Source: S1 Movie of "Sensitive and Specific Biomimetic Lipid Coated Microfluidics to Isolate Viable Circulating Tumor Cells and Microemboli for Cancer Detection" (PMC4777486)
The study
The authors coat the inner walls of microfluidic channels with a supported lipid bilayer carrying an antibody against EpCAM, pass blood through them, rinse with buffer, and test how the coating handles tumor cells and blood cells.

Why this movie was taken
It is part of the tests of the buffer rinse step. In these tests, human colorectal cancer HCT116 cells pre-stained with CellTracker Green are spiked into healthy donor blood, run through the channel, and nuclei are stained with Hoechst (blue). Cells with both green and blue are counted as cancer cells; cells with blue only are counted as white blood cells (WBCs). Single fluorescence view inside the channel. The flow rate is printed (4 ml/hr in the first frame, 50 ml/hr in the last); circles labelled WBC No. 1-3 and CTC No. 1-2 appear in some frames, as does "3X Speed". Scale bar 100 µm. Frame interval not given; the exact chip type, and that this clip used spiked HCT116, are inferred from the text.

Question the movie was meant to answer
How do the cells on the coated surface behave at different flow rates?

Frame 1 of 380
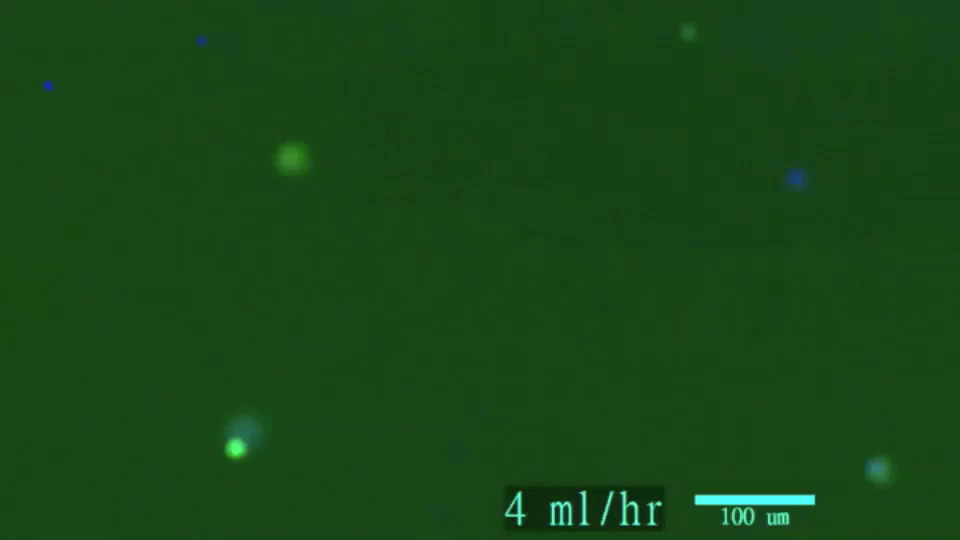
The system is a contest between adhesion and fluid drag. HCT116 cells carry EpCAM, an epithelial adhesion protein that the wall's antibody recognises, while blood leukocytes largely lack it. In a fluid supported bilayer, lipid-anchored antibodies can generally diffuse and gather beneath a cell, so a tumor cell could build up many bonds. A leukocyte should have only weak, nonspecific contact with the lipid, which tends to resist fouling. Buffer flow pulls on both, and wall shear rises with flow rate; the larger tumor cells also feel more drag, so size alone would not favour their retention. The experiment asks which cells hold on as the flow increases.

At 4 ml/hr, the gentle starting point, both populations appear to be present and sparse. One cell in the close-up carries CellTracker and Hoechst together, as expected of a nucleated HCT116 cell. Another double-stained cell lies against a compact, intensely CellTracker-loaded body, perhaps a second tumor cell or a fragment. Three smaller Hoechst-only objects fit leukocytes, although the two tiniest could be free nuclei or debris. Two bodies show CellTracker with little clear Hoechst, so their identity is less certain. Blurring suggests that some cells lie at different heights, and a single frame cannot show which are bound, rolling or drifting.

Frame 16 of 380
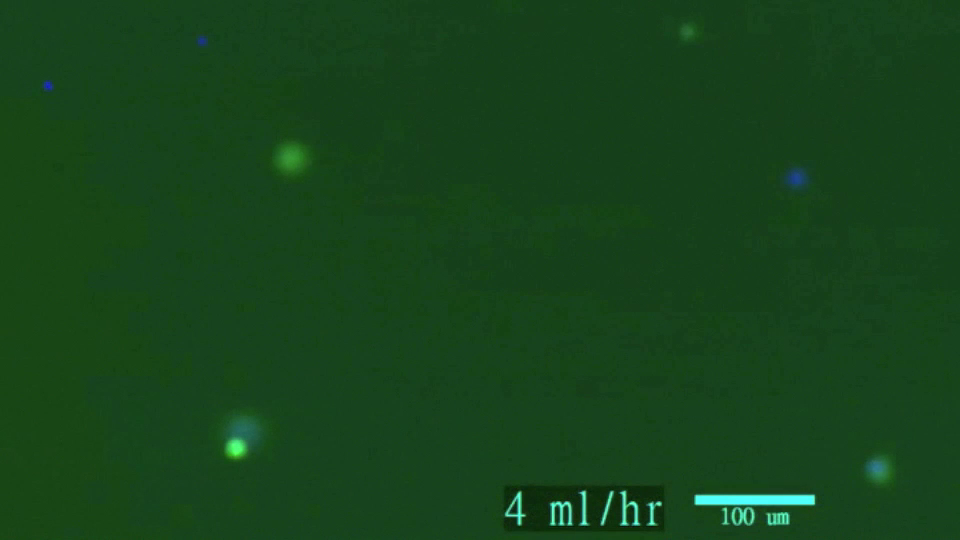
At 4 ml/hr, adhesion is holding against drag for both populations. The double-stained HCT116 cell, the pair with the compact CellTracker-rich body, the CellTracker-only bodies and all three Hoechst-only cells keep their places, so none is visibly rolling or drifting, which settles the question left open at the start. A cell carried freely at this flow would probably cross the field quickly, although the frame interval is unknown.

The leukocytes' persistence is informative: weak, nonspecific contact with the lipid is apparently enough at this shear, so gentle rinsing does not yet separate them from tumor cells that can bind through EpCAM. Staying put therefore does not show that a cell is held by antibody. The sharp and blurred cells are equally still, so they may be held on different coated walls rather than suspended. The two smallest Hoechst-only objects, roughly 8 µm across, fit leukocyte nuclei better than debris.

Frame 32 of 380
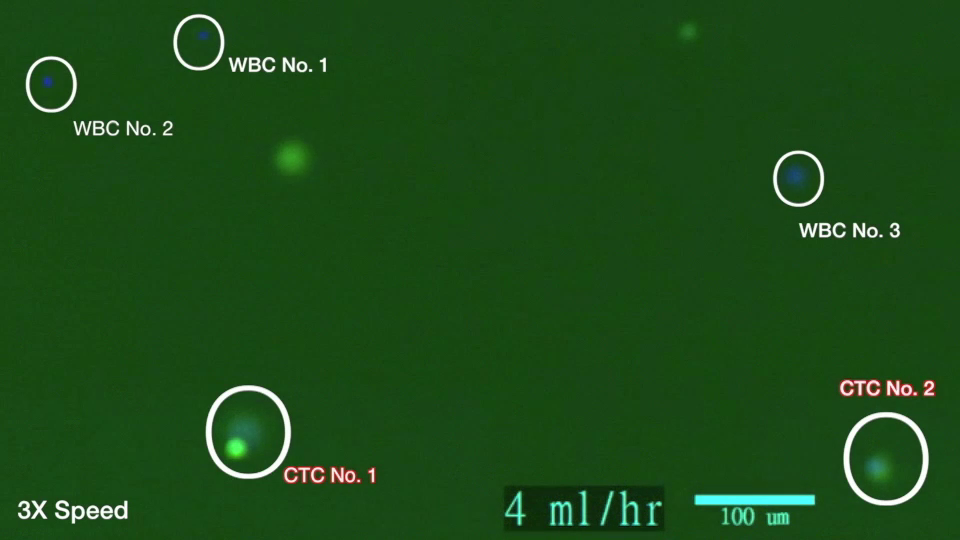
Both populations are still holding at 4 ml/hr, but WBC No. 1 may be starting to loosen. It ends about 5 µm from where it was, while WBC No. 2 shifts about 3 µm and WBC No. 3 about 2 µm, all the same way. Some 2 µm of this comes to all three together near the start of the interval, so it could be slight misalignment of the Hoechst channel or a jump in the footage. Afterwards WBC No. 1 alone keeps creeping, by nearly 3 µm. Weak, nonspecific contacts that break and re-form under drag could let a cell creep like this; multiple EpCAM-antibody bonds would resist it, and the CellTracker-bearing cells move by about 1 µm or less. Detachment has not occurred.

The authors' labels support the earlier identities: the three Hoechst-only cells are leukocytes, and the two double-stained objects are tumor cells, with the pair counted as one, CTC No. 1. The two CellTracker-only bodies stay unlabelled, consistent with lacking a clear nucleus. Hoechst looks dimmer in the leukocytes and background alike, so this need not mean nuclear loss. Playback is now marked 3X, so each step may span more real time.

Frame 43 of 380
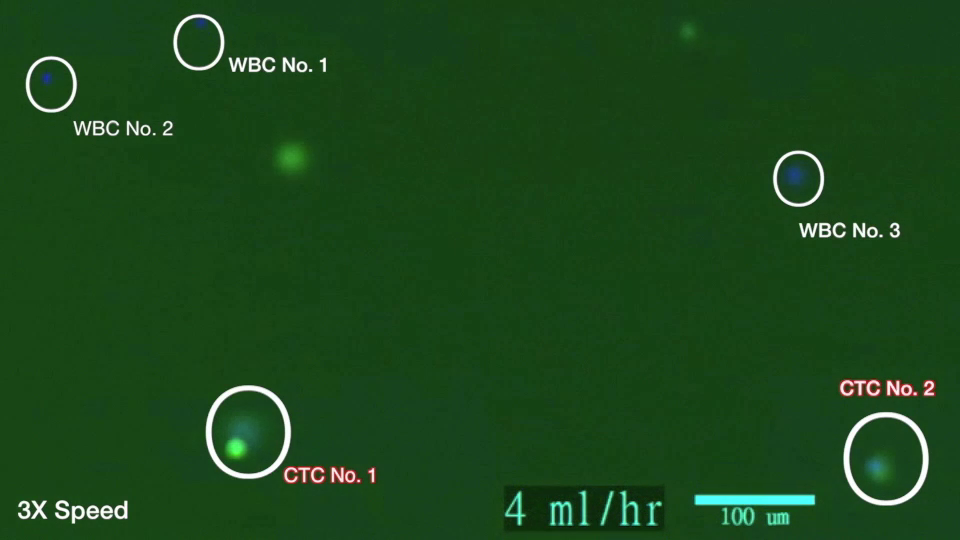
WBC No. 1 is now losing its grip at 4 ml/hr: its nucleus moves roughly 10 µm, about a cell width, in the direction of its earlier shift, and most of the travel comes late in this interval. WBC No. 2 creeps only about 3 µm the same way, while WBC No. 3 and both tumor cells essentially hold. Because the leukocytes move by different amounts, misaligned Hoechst imaging no longer explains WBC No. 1's displacement.

The slow, stuttering travel fits a cell still touching the wall, with weak contacts that yield and re-form under drag, rather than one swept freely downstream. Active crawling could also move a leukocyte this far, but would probably need longer than this interval, though the timing is uncertain. The leukocytes' uneven response probably reflects differences in contact area, bond number or local shear. The tumor cells' stability fits EpCAM-antibody bonding, but WBC No. 3 holds without any expected EpCAM, so the separation is incomplete.

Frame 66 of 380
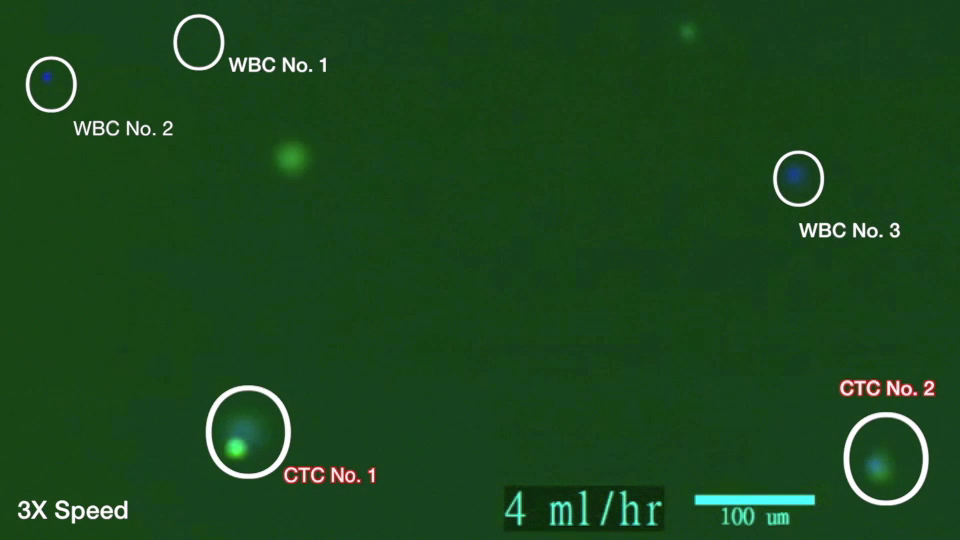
WBC No. 1 has lost its place on the wall at 4 ml/hr. Its nucleus sits almost still less than 20 µm from the edge of the field, then leaves abruptly about midway through the interval in the direction it was creeping. In its last view it is smeared along its path to at least twice its earlier length, so it was moving by more than a cell width within one exposure. This is far faster than its creep and suggests that the remaining contacts failed together and flow took the cell, although fast rolling along the lipid is possible. Bleaching is unlikely, because the other nuclei keep their Hoechst signal.

At the same moment a free, Hoechst-positive cell crosses the field as a streak about 50 µm long. It enters from the side opposite WBC No. 1's exit and next appears roughly 340 µm further along, in the same lane. It marks the flow direction, and supports drag over crawling as the cause of the leukocyte creep.

WBC No. 2 shifts by only 1-2 µm, and WBC No. 3 and both tumor cells stay put. Gentle rinsing thus removes the weakest-held leukocyte but not all of them, which fits cell-to-cell variation in nonspecific contact. EpCAM bonding probably holds the tumor cells, but this shear does not yet test it.

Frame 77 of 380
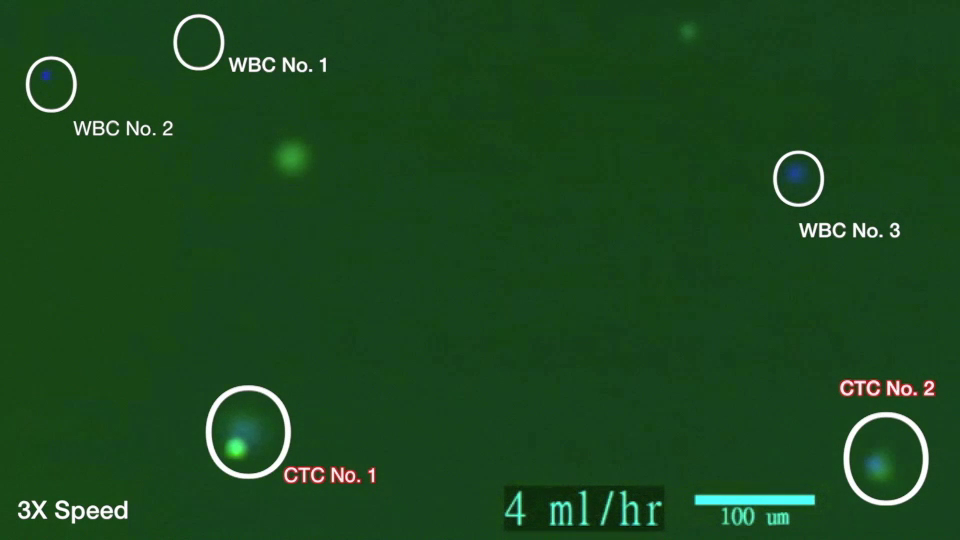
The remaining cells hold against drag at 4 ml/hr, with no further loss of adhesion. WBC No. 2 and WBC No. 3 stay within about 1-2 µm of where they were, too little to call continued creep, and both tumor cells and the CellTracker-only bodies keep their places. WBC No. 1's site stays empty, and no clear new cell settles in the field.

The departure of WBC No. 1 therefore did not begin a steady stripping of leukocytes. At this shear, the rinse has probably taken the weakest-held cell in view, leaving two whose nonspecific contacts can bear the load, at least over this short interval. Bond loss is a matter of chance, so a longer wait could still free them. Tumor cells and remaining leukocytes behave alike here, so any extra strength from EpCAM-antibody bonding would show only under greater drag.

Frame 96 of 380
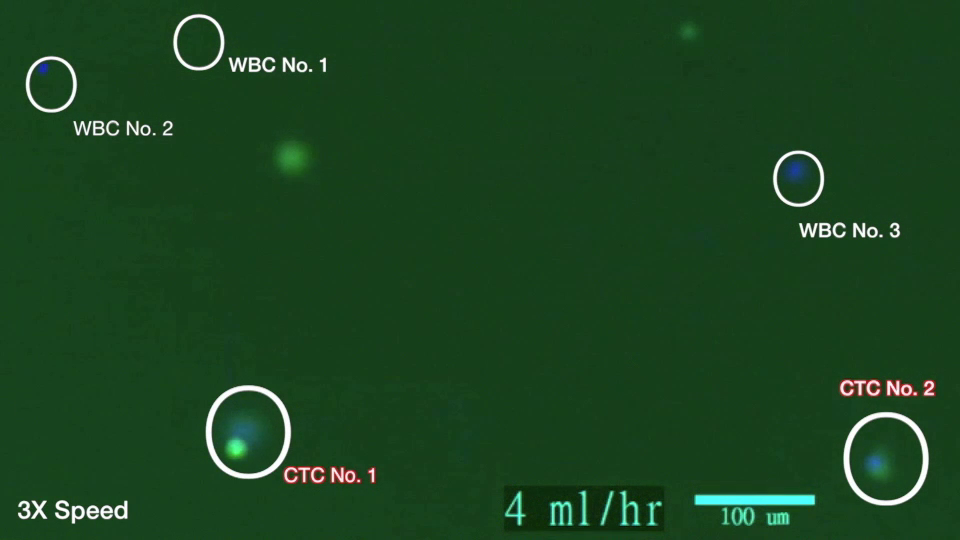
WBC No. 2 is slipping again at 4 ml/hr: its nucleus moves about 6 µm, still less than a cell width, in the direction WBC No. 1 took before it left. It goes in small steps separated by stillness, the largest about 3.5 µm, early in the interval. This fits a cell still touching the lipid, whose few nonspecific contacts fail and re-form under drag. The shared heading of the two leukocytes favours flow over independent crawling, although slow migration is not excluded.

The previous note's view that both remaining leukocytes could bear this load now looks too strong for WBC No. 2, which had probably only paused. WBC No. 3 shifts by about 2 µm, making some 4 µm since frame 32, so its hold is firmer but not perfect.

The tumor cells differ from each other. CTC No. 1 stays in place, but CTC No. 2 has gone about 3 µm downstream since frame 32, around 1 µm of it in this interval, and its CellTracker signal now has a faint shoulder on the downstream side. CTC No. 1's nucleus and the dimmer CellTracker-only body do not share the movement, so drift of the view does not explain it. CTC No. 2 is probably leaning or yielding slightly while it stays bound, which EpCAM-antibody bonds would allow without release.

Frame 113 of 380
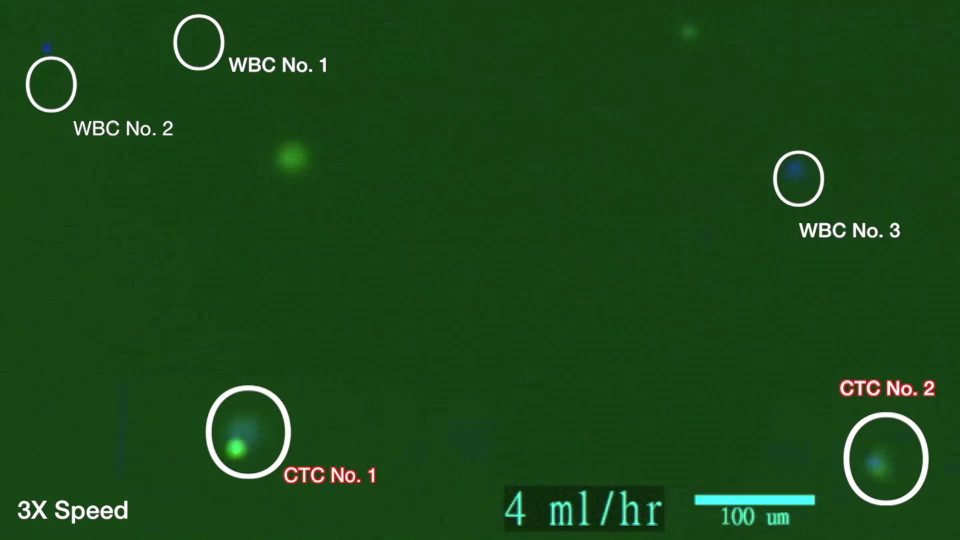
WBC No. 2 is losing ground in bursts at 4 ml/hr: its nucleus travels about 17 µm, roughly two cell widths, along the heading WBC No. 1 took. Most of that distance comes early in the interval, about 12 µm of it in a single step, and the cell then nearly stops, still on the wall and in view. Slip followed by arrest suggests that a few weak contacts fail together, drag pushes the cell along, and new contacts form and catch it. The fluid lipid may help it slide, though these frames cannot tell sliding from rolling. Such a fast start makes active crawling less likely.

As the interval ends, a free cell passes as a Hoechst streak nearly 80 µm long, lying along the same heading. It shows how fast an unbound cell goes at this flow, and so how strongly WBC No. 2's contacts are still braking it.

WBC No. 3 moves only about 1 µm, CTC No. 2 less than that and CTC No. 1 not measurably, so the same flow meets very different grips. The tumor cells' retention fits EpCAM-antibody bonding, but WBC No. 3 shows that steadiness alone is not proof. Hoechst dims in tumor cells and leukocytes along with the background, so this probably reflects imaging or bleaching rather than nuclear loss.

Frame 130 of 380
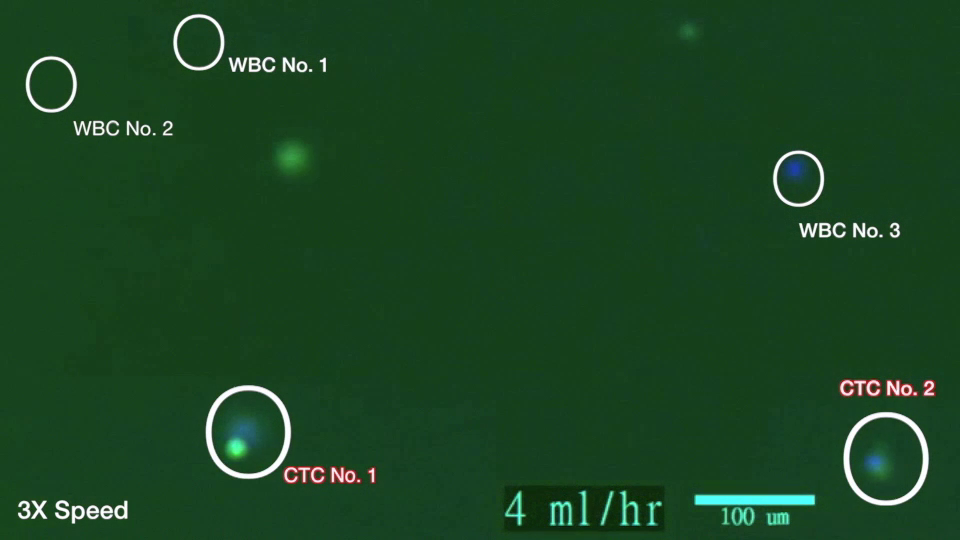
WBC No. 2 has now lost its place on the wall at 4 ml/hr. Its nucleus stays nearly still for about the first half of the interval, then jumps about 35 µm, several cell widths, along its earlier heading to the edge of the field and is gone. Arrest followed by a larger, faster slip fits a leukocyte whose last few nonspecific contacts fail almost together, leaving drag to carry it. Whether it came off entirely or rolled away along the lipid cannot be seen. The speed makes active crawling unlikely, and the shared exit direction with WBC No. 1 strengthens the case for flow.

Two of the three labelled leukocytes are now gone without any increase in flow, whereas both tumor cells remain attached, as expected if EpCAM-antibody bonds share the load. The survivors are not all fixed, however. Since frame 32 WBC No. 3 has crept between 5 and 6 µm downstream and CTC No. 2 between 3 and 4 µm, and CTC No. 2's CellTracker now tapers further downstream than at the start. CTC No. 1's nucleus has not moved. A little yielding is therefore not unique to leukocytes; what separates the cells so far is whether yielding ends in release. Hoechst brightens again in WBC No. 3 and the tumor cells, so the earlier dimming was an imaging fluctuation and not bleaching.

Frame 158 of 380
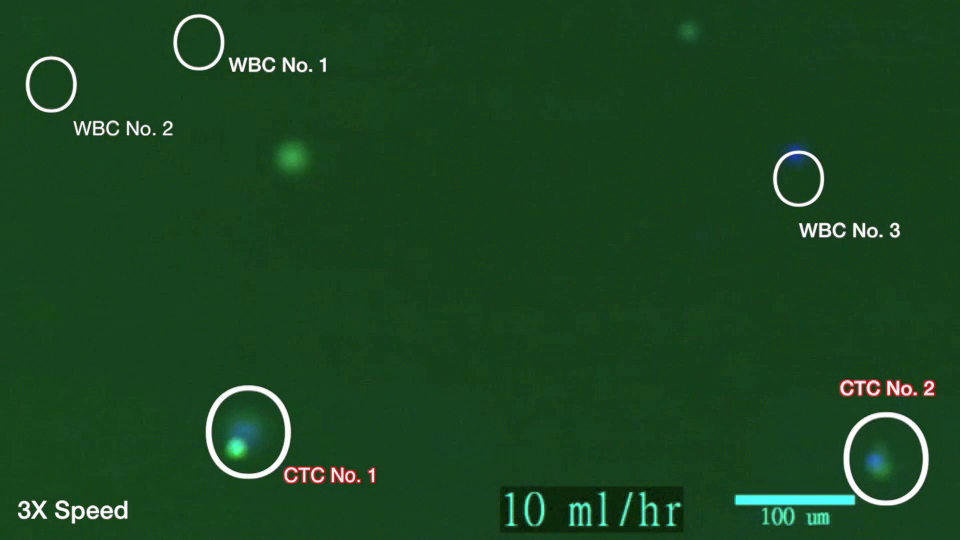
The printed flow has risen to 10 ml/hr, and WBC No. 3 has yielded. Its nucleus moves about 12-13 µm, roughly two thirds of its own width, in the direction the other two leukocytes took. Most of this travel, about 9 µm, appears at once where the new flow rate begins. The scale bar jumps at the same point, so this is a new clip and the slip may have happened in unseen time. In laminar flow, wall shear scales with flow rate, so the load should become about 2.5 times greater. The cell probably broke its weakest contacts, slid or rolled, and was caught by remaining or new ones; it is still on the wall.

A second, smaller response comes late in the interval. WBC No. 3 and CTC No. 2 move 1-2 µm downstream in the same instant, and the brighter CellTracker-only body by less, while CTC No. 1's nucleus and the dimmer body do not. A sudden rise in drag would do this, so the full load may act only from then. CTC No. 2 gives way by less than WBC No. 3 and stays bound, despite probably feeling more drag for its size. This supports EpCAM-antibody bonding more than its retention at 4 ml/hr did. The CellTracker-only bodies also hold, but their unclear identity limits what that means.

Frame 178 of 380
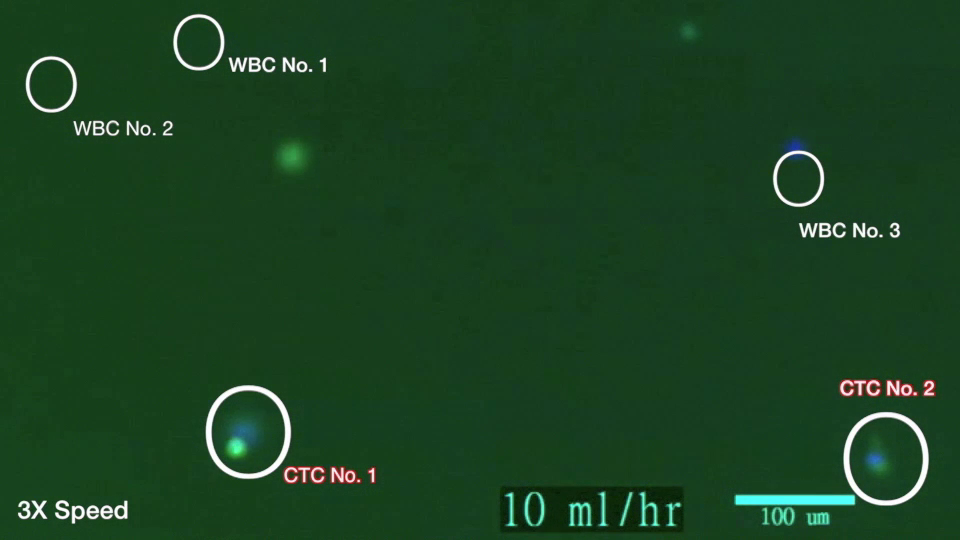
CTC No. 2 is being drawn out at 10 ml/hr while its nucleus stays within about 1-2 µm of its place. The CellTracker-filled shoulder that already showed at 4 ml/hr grows into a clear extension pointing where the leukocytes went, and the cell's downstream reach rises from about 25 to 30 µm. Its gradual growth after the load rose fits drag pulling out a weakly attached part of the cytoplasm, or a bleb, while EpCAM-antibody bonds hold the rest. A slight tilt of the cell or an active protrusion could look similar, and the extension is dim. CTC No. 1 shows no comparable change, so the two tumor cells may differ in stiffness or in how their contacts are arranged.

WBC No. 3 responds differently: its nucleus creeps about 5 µm further downstream, less than its own width and without a sudden jump. Its contacts still slip and re-form, slowing it but not stopping it. At this shear the leukocyte slides or rolls along the lipid, while the tumor cells remain anchored.

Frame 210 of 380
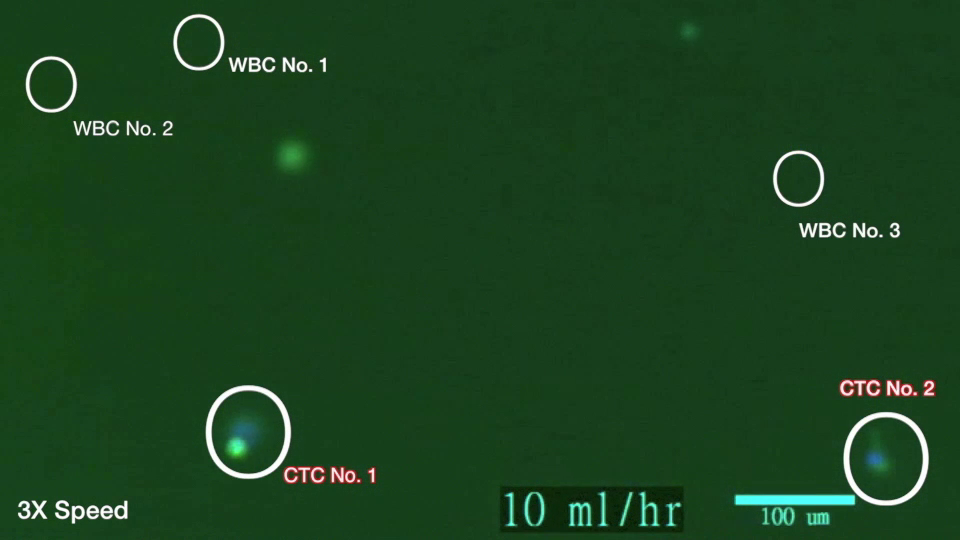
WBC No. 3 has been released at 10 ml/hr, so the flow has now cleared all three labelled leukocytes. For more than half of the interval its nucleus only creeps, by about 3 µm. It then appears some 27 µm downstream, still bright and slightly smeared along its path, and after that it is gone. The tumor cells keep their Hoechst signal, so bleaching does not explain the loss. From that last position it still had about 95 µm to cross, and it did so between two successive views, so it sped up after letting go. This suggests that it came off the wall and was swept away, although fast rolling is possible. The last few nonspecific contacts probably failed together under a steady load, since bond rupture is a matter of chance.

Both tumor cells stay anchored, as multiple EpCAM-antibody bonds would predict. CTC No. 2's extension lengthens by a few micrometres more while its nucleus stays put, so the deformation continues without becoming detachment. The flow now separates the labelled populations, although only five cells are compared.

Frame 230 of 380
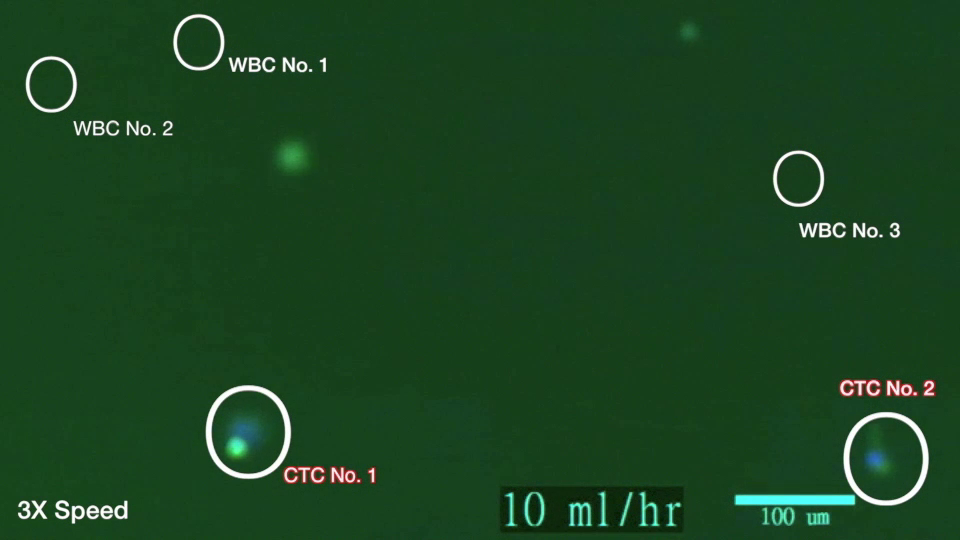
The tumor cells' adhesion is in balance with drag at 10 ml/hr. Both double-stained cells keep their places with no measurable creep, whereas each leukocyte slipped before it was lost. CTC No. 2 still carries its CellTracker-filled extension, which now reaches at least 34 µm downstream of the cell's brightest part, against about 20 µm when the cell was round. It has lengthened little in this interval, and its tip runs under the label ring, so a small further gain could be hidden. The slowing suggests that membrane and cortical tension are coming close to matching the pull of the flow. CTC No. 1 also keeps its compact CellTracker-rich body against it, so that contact bears this load too.

The leukocyte sites stay empty and no new cell settles in view, so the rinse has left no visible Hoechst-only cells here. The CellTracker-only bodies hold as well; without clear nuclei, they cannot be counted as evidence for EpCAM bonding. How much reserve strength the tumor cells have remains untested until the flow rises again.

